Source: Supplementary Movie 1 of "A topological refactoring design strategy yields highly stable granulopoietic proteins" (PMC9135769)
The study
The authors redesign the cytokine G-CSF by computer into smaller proteins (the Boskar designs) intended to bind the G-CSF receptor, and test what they do to blood-forming cells. One test uses NFS-60, a mouse blood-cell line kept in IL-3 and routinely used to measure responses to G-CSF. Cells are washed out of IL-3 medium before the assay.

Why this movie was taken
It is the no-treatment condition (PBS only) in a set of four; the others receive rhG-CSF, Boskar3 or Boskar4. Cells were filmed in an IncuCyte live-cell system with a ×10 objective. The picture is grey transmitted light; no fluorescent marker is described. Three fields are shown side by side, each with its own scale bar (its number is hard to read here) and clock. The paper does not say how the three differ; they may be replicate wells. The clocks run from 0d 0h 0m to 5d 16h 0m (136 h), over 36 frames, so about 4 h apart if evenly spaced.

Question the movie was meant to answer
How do the number and appearance of NFS-60 cells change, if at all, over 136 h with PBS only?

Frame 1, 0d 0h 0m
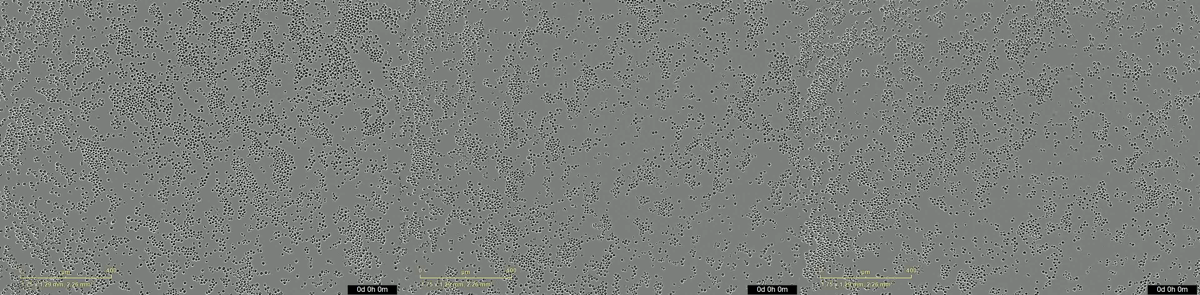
NFS-60 cells are mouse myeloid leukaemia cells that grow unattached and cannot support their own survival: they need a cytokine signal. From other work, IL-3 or G-CSF binding brings receptor chains together and activates JAK kinases, which drive STAT, Ras-MAPK and PI3K-Akt signalling. These pathways push cells through the cycle and keep pro-death BCL-2-family proteins in check. G-CSF does this by pairing two G-CSF receptors, the step the Boskar designs are meant to reproduce. Here the cells have been washed out of IL-3 and given only PBS, so the movie asks how far they get without a receptor agonist, and sets the baseline for the treated wells.

At the start the population looks largely intact. Most cells are round, smooth-edged and similar in size, with the dark centre and bright rim of a refractile cell, and few obvious fragments lie between them. They have settled in a single layer as loose islands and scattered singles, probably through settling and weak cell contact rather than spreading on the plastic. The first field starts most crowded, so each field is best compared with itself. Paler cells along the left edges probably reflect focus or illumination, not poor health. Intact shape cannot show whether survival signalling has already fallen.

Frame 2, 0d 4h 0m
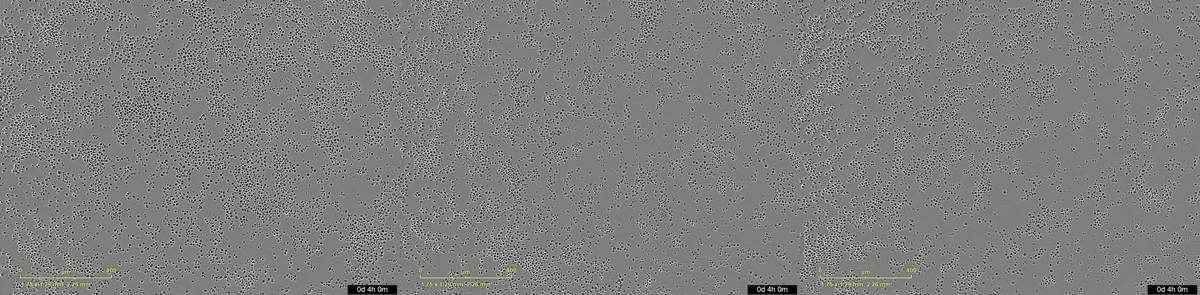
Four hours on, the NFS-60 cells are still largely intact, so losing IL-3 has not yet caused visible widespread death. Most remain round and bright-rimmed, with no clear wave of shrinkage, blebbing or fragments. Such a delay is expected. In other IL-3-dependent lines, receptor signalling falls within minutes to hours, but death usually follows many hours later, as MCL-1 is lost and BH3-only proteins, PUMA more than BIM in Ba/F3 cells [PMC5913275], build up enough to open mitochondria through BAX and BAK.

Detected cells rise slightly, by about 3–6% in each field. Cells already committed to the cycle may be finishing their divisions, but late-settling cells or islands spreading into a flatter layer would raise the count too, and individuals cannot be followed across this gap.

The larger change is the arrangement. Islands have shifted, broken up and merged into broader patches in the first field, which supports the earlier view that these cells are only loosely held. Medium currents, plate handling or the cells' own crawling could all have moved them, so local gains or losses are not evidence of growth or death.

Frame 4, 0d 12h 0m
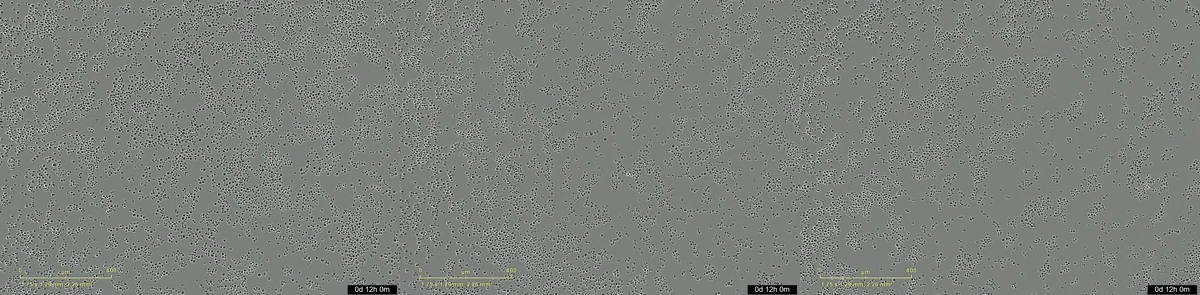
At 12 h without IL-3, the NFS-60 cells are shrinking before any widespread death, while their number holds. In all three fields, neighbouring cells in the islands sit closer together, about 10.5 µm between centres against 11.0 µm at 4 h, and their dark centres have lost roughly a sixth of their contrast. In the companion rhG-CSF wells the centres do not fade over the same hours. Defocus would weaken contrast but should not bring centres closer, so smaller cells explain this better, perhaps with tighter packing. In other IL-3-dependent cells, losing PI3K-Akt-mTOR signalling cuts nutrient uptake and shrinks cells before they die, and early atrophy of that kind is probably under way here.

Most cells remain separate, round and bright-rimmed, with no obvious build-up of fragments, though fragments a few micrometres across would be hard to resolve. Counts change by less than 2% in each field from 4 h. Twelve hours is too short for that to prove cell-cycle arrest, and a few divisions could be balanced by a few losses.

The islands rearranged mainly by 8 h, then largely kept their outlines to 12 h, with slower local movement since.

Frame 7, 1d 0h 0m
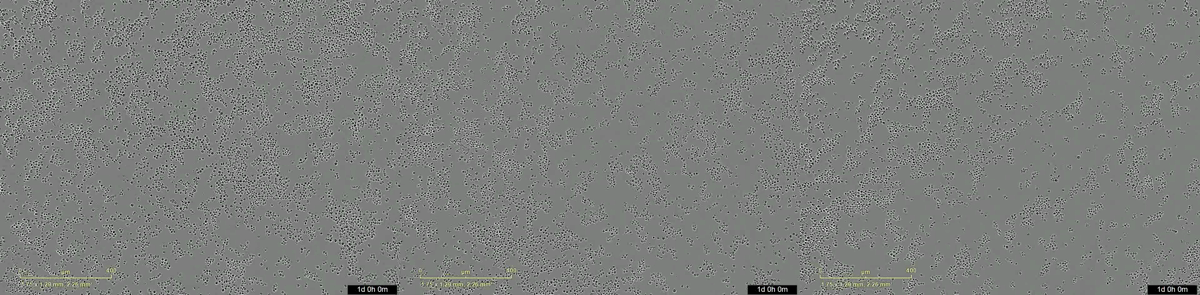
After a full day without IL-3, the NFS-60 population is holding its number rather than expanding or collapsing. Counts in each field change by less than 3% from 12 to 24 h, and no new sheets of cells fill the gaps. Cytokine should have made a difference by now: in the companion rhG-CSF wells, cell number rises by about 20–30% between 8 and 24 h. The lack of net gain here is probably due to cells stalling in G1 as Ras-MAPK and STAT5 drive to cyclin D and MYC fades, though a few divisions offset by losses would look the same.

The atrophy suggested at 12 h continues slowly. Neighbouring centres close to about 10.3 µm and the dark centres keep fading in all three fields, while rhG-CSF-treated cells keep wider spacing. Most cells remain round and bright-rimmed without widespread fragmentation, so any death is still limited, perhaps because remaining anti-apoptotic proteins or serum factors delay BAX/BAK activation.

Movement is also dying down. Each four-hour step rearranges the islands less than the one before, whereas the sparser rhG-CSF wells are still reshuffling. Passive settling would slow in the same way, but weaker crawling by starved cells probably contributes.

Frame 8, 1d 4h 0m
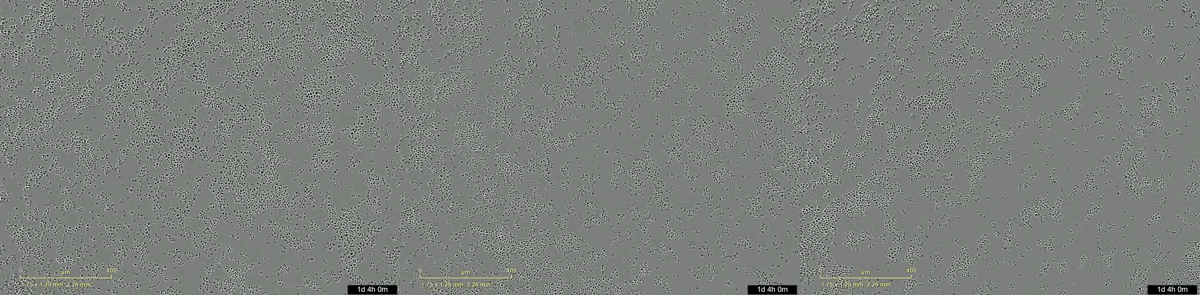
NFS-60 cells show no clear change in number or condition between 24 and 28 h without IL-3. Most remain round and bright-rimmed, crowding within each field is similar, and neither new clusters nor a build-up of fragments appears. This fits a population that is mostly stalled but still alive, though a few divisions balanced by a few deaths would be missed.

In the crowded first field, islands and the gaps between them move by about the same small amount in the same direction while keeping their shapes. Such a shared shift is more likely a change in imaging position than migration. Once it is allowed for, many cell groups persist with only small rearrangements, which argues against a wave of death or rapid growth here.

Underneath, pro-death BCL-2-family proteins may be gaining on the remaining protectors, as in other cytokine-starved lines, but cell shape does not yet reveal it.

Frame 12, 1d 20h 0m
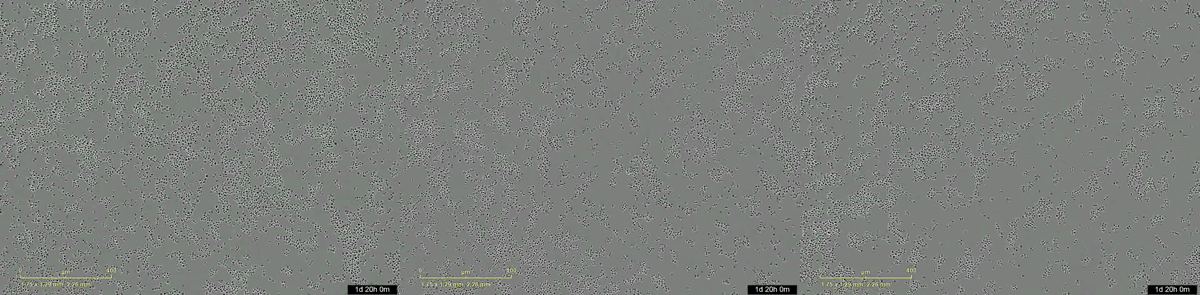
By 44 h without IL-3, NFS-60 cells still show no net growth, and the shrinkage of the first day has levelled off. Counts stay within about 4% of their 28 h values in each field, with a small loss only in the third, and the same islands persist apart from small back-and-forth shifts of whole groups that point to imaging position rather than migration.

In the crowded first field many cells look smaller and less regular from about 36 h, with weaker rims, but the distance between neighbouring centres stays at about 10.3 µm. A second round of shrinkage should have brought touching cells closer still. The fading occurs in all three fields and comes while fine detail is being lost across the whole recording, so it does not show that the cells are deteriorating.

The cells have probably reached a smaller, low-metabolism size as Akt-mTOR signalling and nutrient uptake fell, and some may be entering apoptosis. Dying cells need not vanish, because corpses can remain in place without phagocytes, so stable crowding does not show that most cells are alive.

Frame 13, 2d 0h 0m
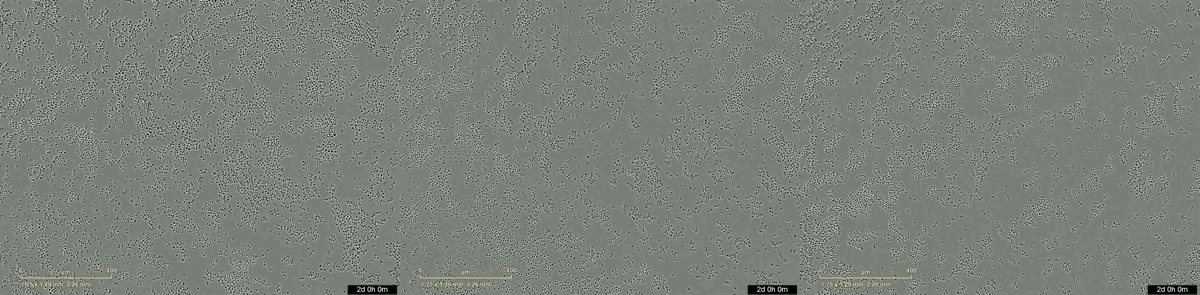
At 48 h without IL-3, NFS-60 cells are still neither expanding nor disintegrating in large numbers, but they are smaller than at the start. Crowding is similar in each field, and in the crowded first field the same islands, short chains and gaps persist once a shared shift, probably of imaging position, is allowed for. Only small rearrangements occur within them, so turnover over these four hours looks low.

Outlines look rounder and centres darker than at 44 h, but the whole recording sharpens abruptly at this time point, so the cells have not recovered and their irregular look at 44 h was mainly loss of detail. Against the equally sharp picture at 0 h, centres are about a fifth to a quarter fainter and neighbouring cells sit about 10 µm apart instead of 11 µm. If spacing follows diameter, volume has fallen by roughly a quarter, as expected when Akt-mTOR signalling no longer supports nutrient uptake, although tighter packing could contribute.

The population is most likely arrested without mitogenic signalling. Some cells may already be dead but still in place, since transmitted light at this scale cannot separate a quiescent cell from an intact corpse.

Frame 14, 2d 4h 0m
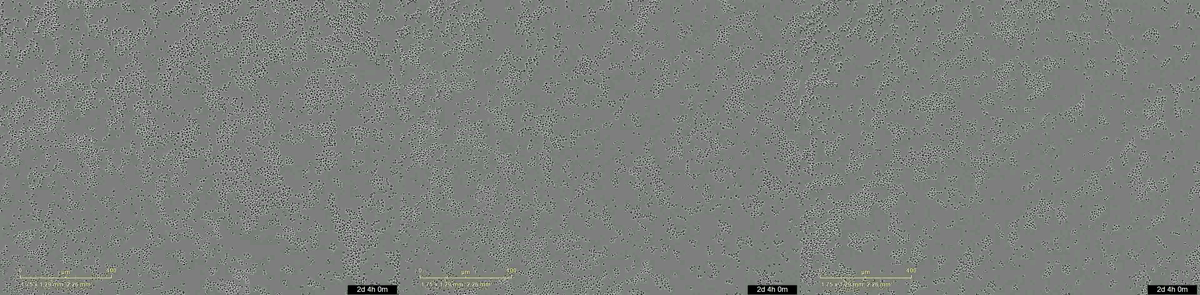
NFS-60 cells show no clear change in number or condition between 48 and 52 h without IL-3. In the crowded first field, the same islands, short chains and single cells can be matched after a shared shift, probably of imaging position. Only small local rearrangements remain, such as a few cells spreading from the edge of a central island. Gaps stay open and fragments do not visibly accumulate, so neither a burst of division nor widespread break-up occurred in these four hours.

The cells' rims look slightly softer and less even, but that is within the earlier frame-to-frame variation and is not evidence of new shrinkage. The lasting lack of expansion fits cells probably held out of the cycle by the loss of JAK-STAT and Ras-MAPK drive. It does not show that they remain viable: in starved cells, BAX/BAK activation can end mitochondrial function before corpses break up, and intact dead cells could stay in these islands.

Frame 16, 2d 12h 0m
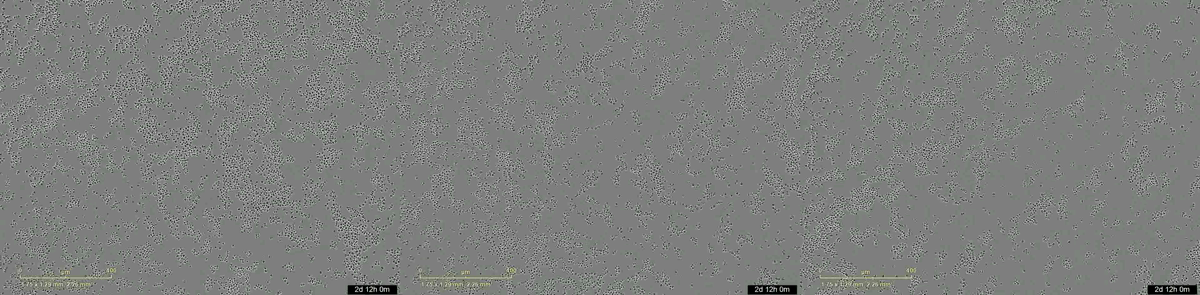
NFS-60 cells remain a persistent but non-expanding population from 52 to 60 h without IL-3. In the middle field, the same islands, branching chains and open gaps can be matched throughout. Small local rearrangements loosen some island edges and tighten others, but no new sheets of cells close the gaps and no islands disappear. Turnover is therefore low, although scattered divisions or losses would be missed at this spacing.

Many cells look a little smaller, with fainter rims, by 60 h. The whole recording loses fine detail over these hours, and neighbouring cells keep the same spacing, so this is not further volume loss. The cells appear to have settled at the reduced size they reached earlier.

The small edge movements could come from feeble crawling by living cells or from passive drift of loosely held ones, so they do not prove viability. The lack of expansion still fits arrest without receptor-driven mitogenic signalling, with an unknown share of intact corpses.

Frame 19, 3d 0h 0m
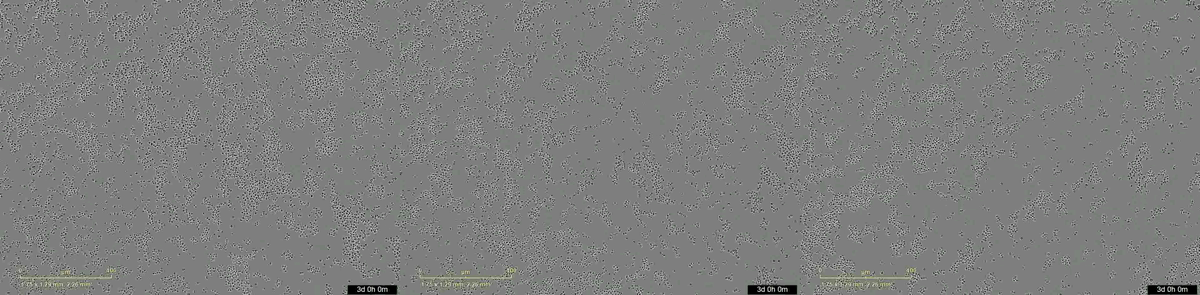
NFS-60 cells neither expand nor break up between 60 and 72 h without IL-3. In the crowded first field, islands and gaps sit roughly 50 µm from their 60 h place by 72 h, but they moved together and the other two fields hardly moved, so this is imaging position rather than migration. Once it is allowed for, the islands at 72 h match those at 60 h closely, down to many short chains and small clusters, with only slight changes at their edges. Cell spacing and rim strength show no clear trend, so the cells are not visibly shrinking further.

Stability this close over 12 h suggests a nearly inert population, with little division, crawling or loss. Three days is a long time for starved cells: in other IL-3-dependent lines, most lose viability within one to three days unless BAX/BAK activation is blocked. Many of these cells may therefore be intact corpses, left in place without phagocytes, though a quiescent fraction living on recycled nutrients through autophagy would look the same.

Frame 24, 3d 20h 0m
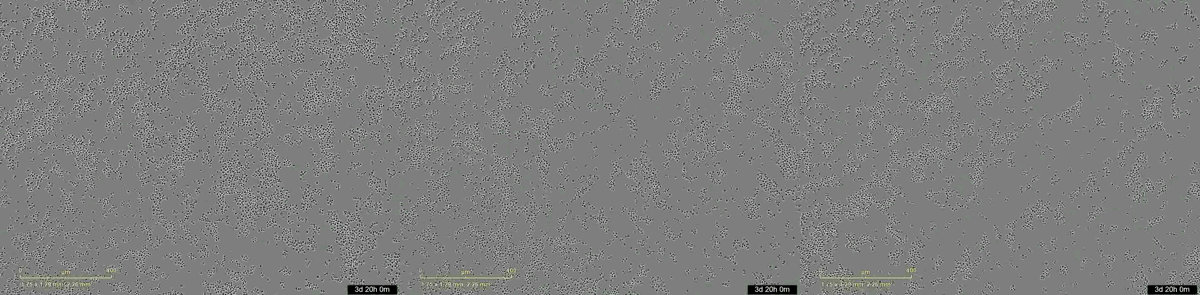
NFS-60 cells stay in the same non-expanding state from 72 to 92 h without IL-3. In the crowded first field, the same islands, bridges and open gaps can be matched throughout once whole-group shifts, probably of imaging position, are allowed for. Only slight loosening and tightening occurs at island edges. No island fills its neighbouring gap or dissolves, and cell size and centre darkness fluctuate without a trend.

Twenty hours with so little rearrangement strengthens the case for an inert population, since dividing or actively crawling cells should have blurred this pattern. Without receptor-driven JAK-STAT and Ras-MAPK signalling, cell-cycle re-entry is not expected, and none is evident at population level.

Whether the cells are alive remains open. Apoptotic cells left without phagocytes usually swell and lyse eventually, yet no wave of fading or debris appears. That could mean a surviving quiescent fraction, or corpses that keep their outlines after their membranes fail.

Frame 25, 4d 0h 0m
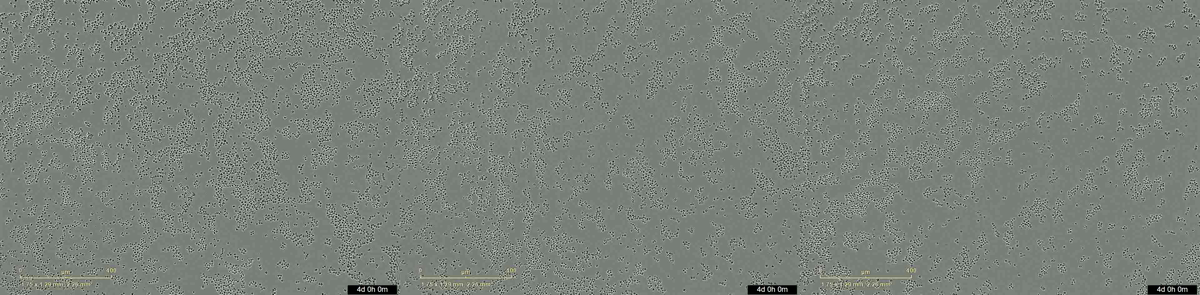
NFS-60 cells show no net growth or mass break-up between 92 and 96 h without IL-3. In the middle field, nearly every island, bridge and gap at 92 h can be found again at 96 h. A few groups have loosened, most clearly a compact island near the lower left of that field, which has opened into a sparser chain with no obvious loss of cells. Weak cell-cell contact would allow this through passive drift or feeble crawling, so it does not show that the cells are alive.

Centres look darker and rims crisper, but the tone of the whole picture changed too, so this is neither recovery nor evidence of medium acidification.

Four days without expansion fits a lasting loss of receptor-driven cyclin D and MYC expression. Dead cells probably make up a growing share as BAX/BAK activation ends mitochondrial function, but with no viability marker, corpses and quiescent survivors still cannot be told apart.

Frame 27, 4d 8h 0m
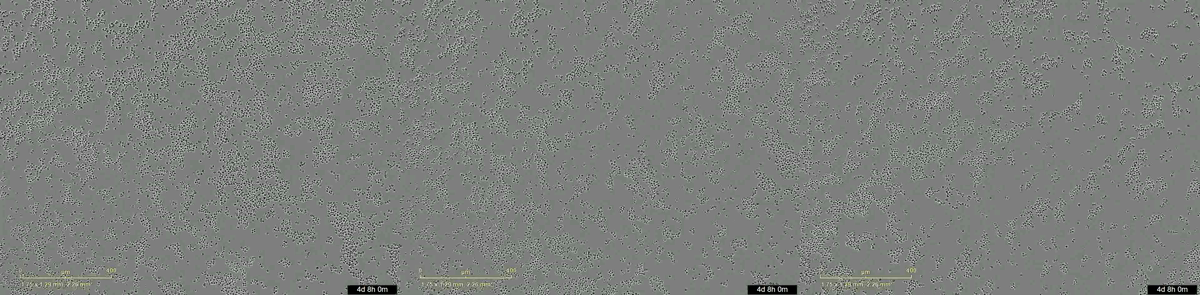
NFS-60 cells remain a non-expanding population from 96 to 104 h without IL-3. In the third field, the large islands, short chains and many scattered singles can be matched throughout, and no gap fills with new cells or group fades into debris. Cell size and rim strength show no change beyond the earlier fluctuation.

A few small groups did regroup, mostly in the second four hours: neighbouring clusters toward the lower left of the third field closed into one compact island, and separate clumps above them linked into a longer chain. Nearby islands held still, so this is local cell movement rather than a shift of the view. It needs no division, and passive drift followed by weak sticking would suffice, but feeble crawling by surviving cells is also possible. "Nearly inert" therefore describes the population better than every cell in it. Without receptor-driven signalling, most cells are probably arrested or dead.

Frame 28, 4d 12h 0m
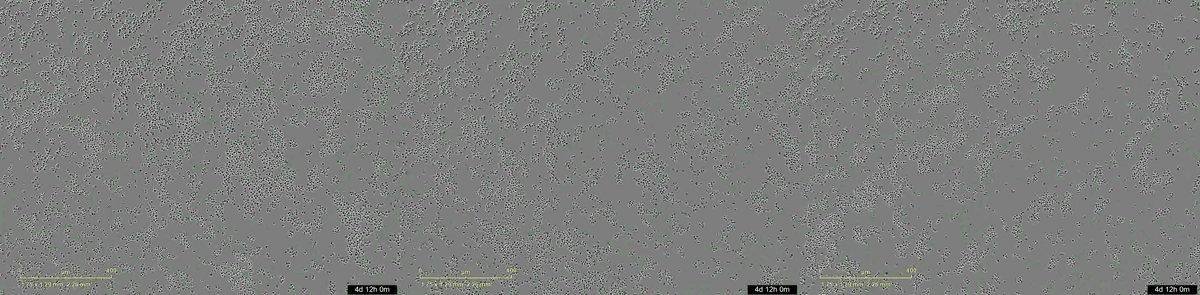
NFS-60 cells still neither expand nor break up between 104 and 108 h without IL-3. In the middle field, islands, star-shaped clusters, chains and gaps move together by a similar amount, which is probably imaging position, and nearly all can be matched once that is allowed for. No gap fills with new cells and no group fades into debris, so net turnover remains low.

What remains after the shared shift is slight loosening: a fairly continuous central patch now has more open spaces between its cells, without obvious loss. Weakly held cells could separate this way by passive drift or feeble crawling, so it does not reveal whether they are alive.

The persistent lack of growth fits sustained loss of receptor-driven JAK-STAT and Ras-MAPK signalling. After four and a half days, many cells are probably dead but still in place; a quiescent minority cannot be excluded, because outlines alone do not report membrane integrity or mitochondrial function.

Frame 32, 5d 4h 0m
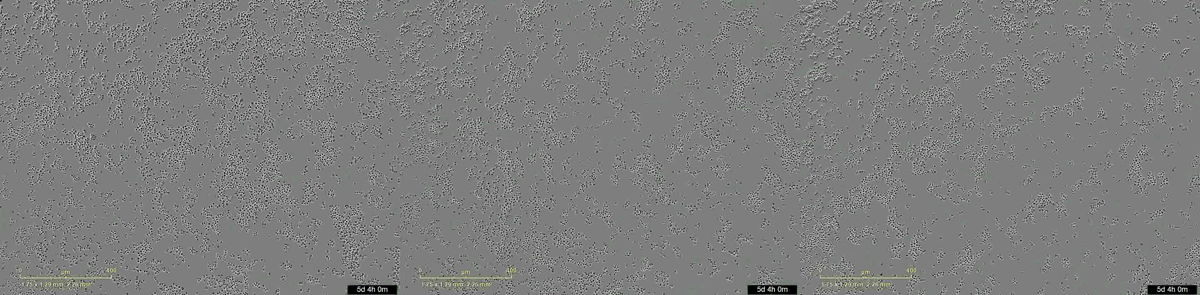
NFS-60 cells remain in the same non-expanding state from 108 to 124 h without IL-3, with slight attrition. In the crowded first field, whole islands shift back and forth together, which is probably imaging position. Once that is allowed for, the ring-like island, the branching chains below it and the large island beside them can be matched throughout, although some edges and interiors are slightly looser by 124 h. No gap fills with new cells and no group breaks down into debris.

Detected cells fall by about 2–3% in each of the three fields. The change is small, but it goes the same way everywhere, so a few cells have probably lysed or faded past detection, or been lifted away or overlapped by neighbours. That could account for part of the loosening, with passive drift of weakly held cells for the rest.

Sixteen hours of such close matching argues against appreciable division or widespread break-up. It fits the continued absence of receptor-driven cyclin D and MYC expression, although neither is measured. Most cells are probably dead or deeply quiescent by now, but persistent outlines cannot give the proportion.

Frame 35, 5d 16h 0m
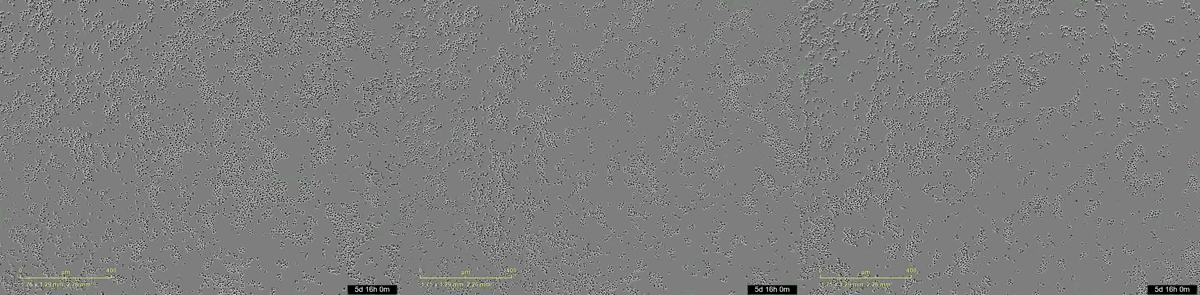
NFS-60 cells end the movie without expanding or breaking up, though slowly thinning. From 124 to 136 h, detected cells fall by a further 1–2% in each field, bringing the loss since 92 h to about 4–5% in all three. In the third field, the broad diagonal island, the forked cluster below it and the neighbouring short chains persist throughout. Apart from a shared back-and-forth shift, probably of imaging position, only slight tightening and loosening occurs at island edges. Centres look somewhat darker at the end in that field, but contrast has fluctuated this way before, so this is not evidence of recovery or late death.

Over 136 h, then, PBS supports no visible population growth. The simplest explanation is that, without a ligand to pair G-CSF or IL-3 receptor chains, JAK-STAT and Ras-MAPK signalling stays too low for sustained cycling. The cells shrank over the first day and then stayed small and nearly still, and most are probably arrested or dead. My earlier leaning toward death rests on other IL-3-dependent lines. The slow thinning fits a trickle of cells lysing, but persistent outlines show neither when most cells died nor how many did.

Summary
NFS-60 cells depend on a cytokine for growth and survival. From other work, IL-3 or G-CSF pairs receptor chains, and the resulting JAK-STAT, Ras-MAPK and PI3K-Akt signalling drives the cell cycle and restrains BAX/BAK-mediated death. Here the cells had been washed out of IL-3 and received only PBS.

At 0 h most cells were round and refractile. Detected cells rose by about 3–8% over the first 4–8 h, perhaps through late settling or last divisions, and there was no sustained growth. Over the first day the cells appear to have shrunk: neighbouring centres closed from about 11.0 to 10.3 µm and dark centres faded in all three fields, then spacing levelled off. Islands rearranged most in the first 8 h and were nearly fixed after about 24–36 h, with slight loosening and a few local regroupings. From about 92 h the count drifted down by 4–5% in every field. No wave of division or fragmentation appeared. The cells probably stalled and atrophied without cytokine signalling, and many may have died in place. The movie measures neither signalling nor viability.

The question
The movie answers partly. For number, the answer is clear at population level: PBS supports no growth. From 0 to 136 h the first two fields end within about 2% of their starting counts and the third about 12% below. Divisions balanced by losses would be missed. Space was not limiting, because rhG-CSF wells in the companion movie, started less crowded, increased about threefold from 8 to 48 h.

For appearance, the cells become smaller and less dark-centred, mostly in the first day. Centres in the rhG-CSF wells faded much less, and defocus should not narrow the spacing, so the change is probably real, though tighter packing may contribute. The crisper look at 48 and 96 h is a refresh of the recording, not recovery. Between those two equally sharp pictures, spacing hardly changes. Fragments do not visibly accumulate, but small ones are below this resolution. Viability is not answered. This movie alone cannot show what the designs do.

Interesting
1. Cell outlines persist for 136 h without mass break-up, after early shrinkage and with only slow late loss. This could mean quiescent survivors or durable corpses. I am confident of the persistence, not its cause. Annexin V with a membrane-impermeant dye, mitochondrial potential, and IL-3 or G-CSF added back at intervals would test it.

2. The crowded first field fares no visibly better than the sparser ones: all three thin by a similar 4–5% after 92 h. Any growth factor the cells release may therefore be too weak to replace IL-3. Confidence is low, because the range of densities is small and the fields may be replicates. Seeding a wide density series, or adding conditioned medium, would test this.

3. The cells stop rearranging within about a day, while rhG-CSF wells keep reshuffling at 24 h. Cytokine signalling may sustain crawling as well as growth, although the rhG-CSF wells are sparser, which leaves more room to move. Small regroupings still occur late, such as at 96–104 h, and could be feeble crawling or drift. Imaging every few minutes at matched density with a viability dye, against fixed cells and an actin inhibitor, would separate these.

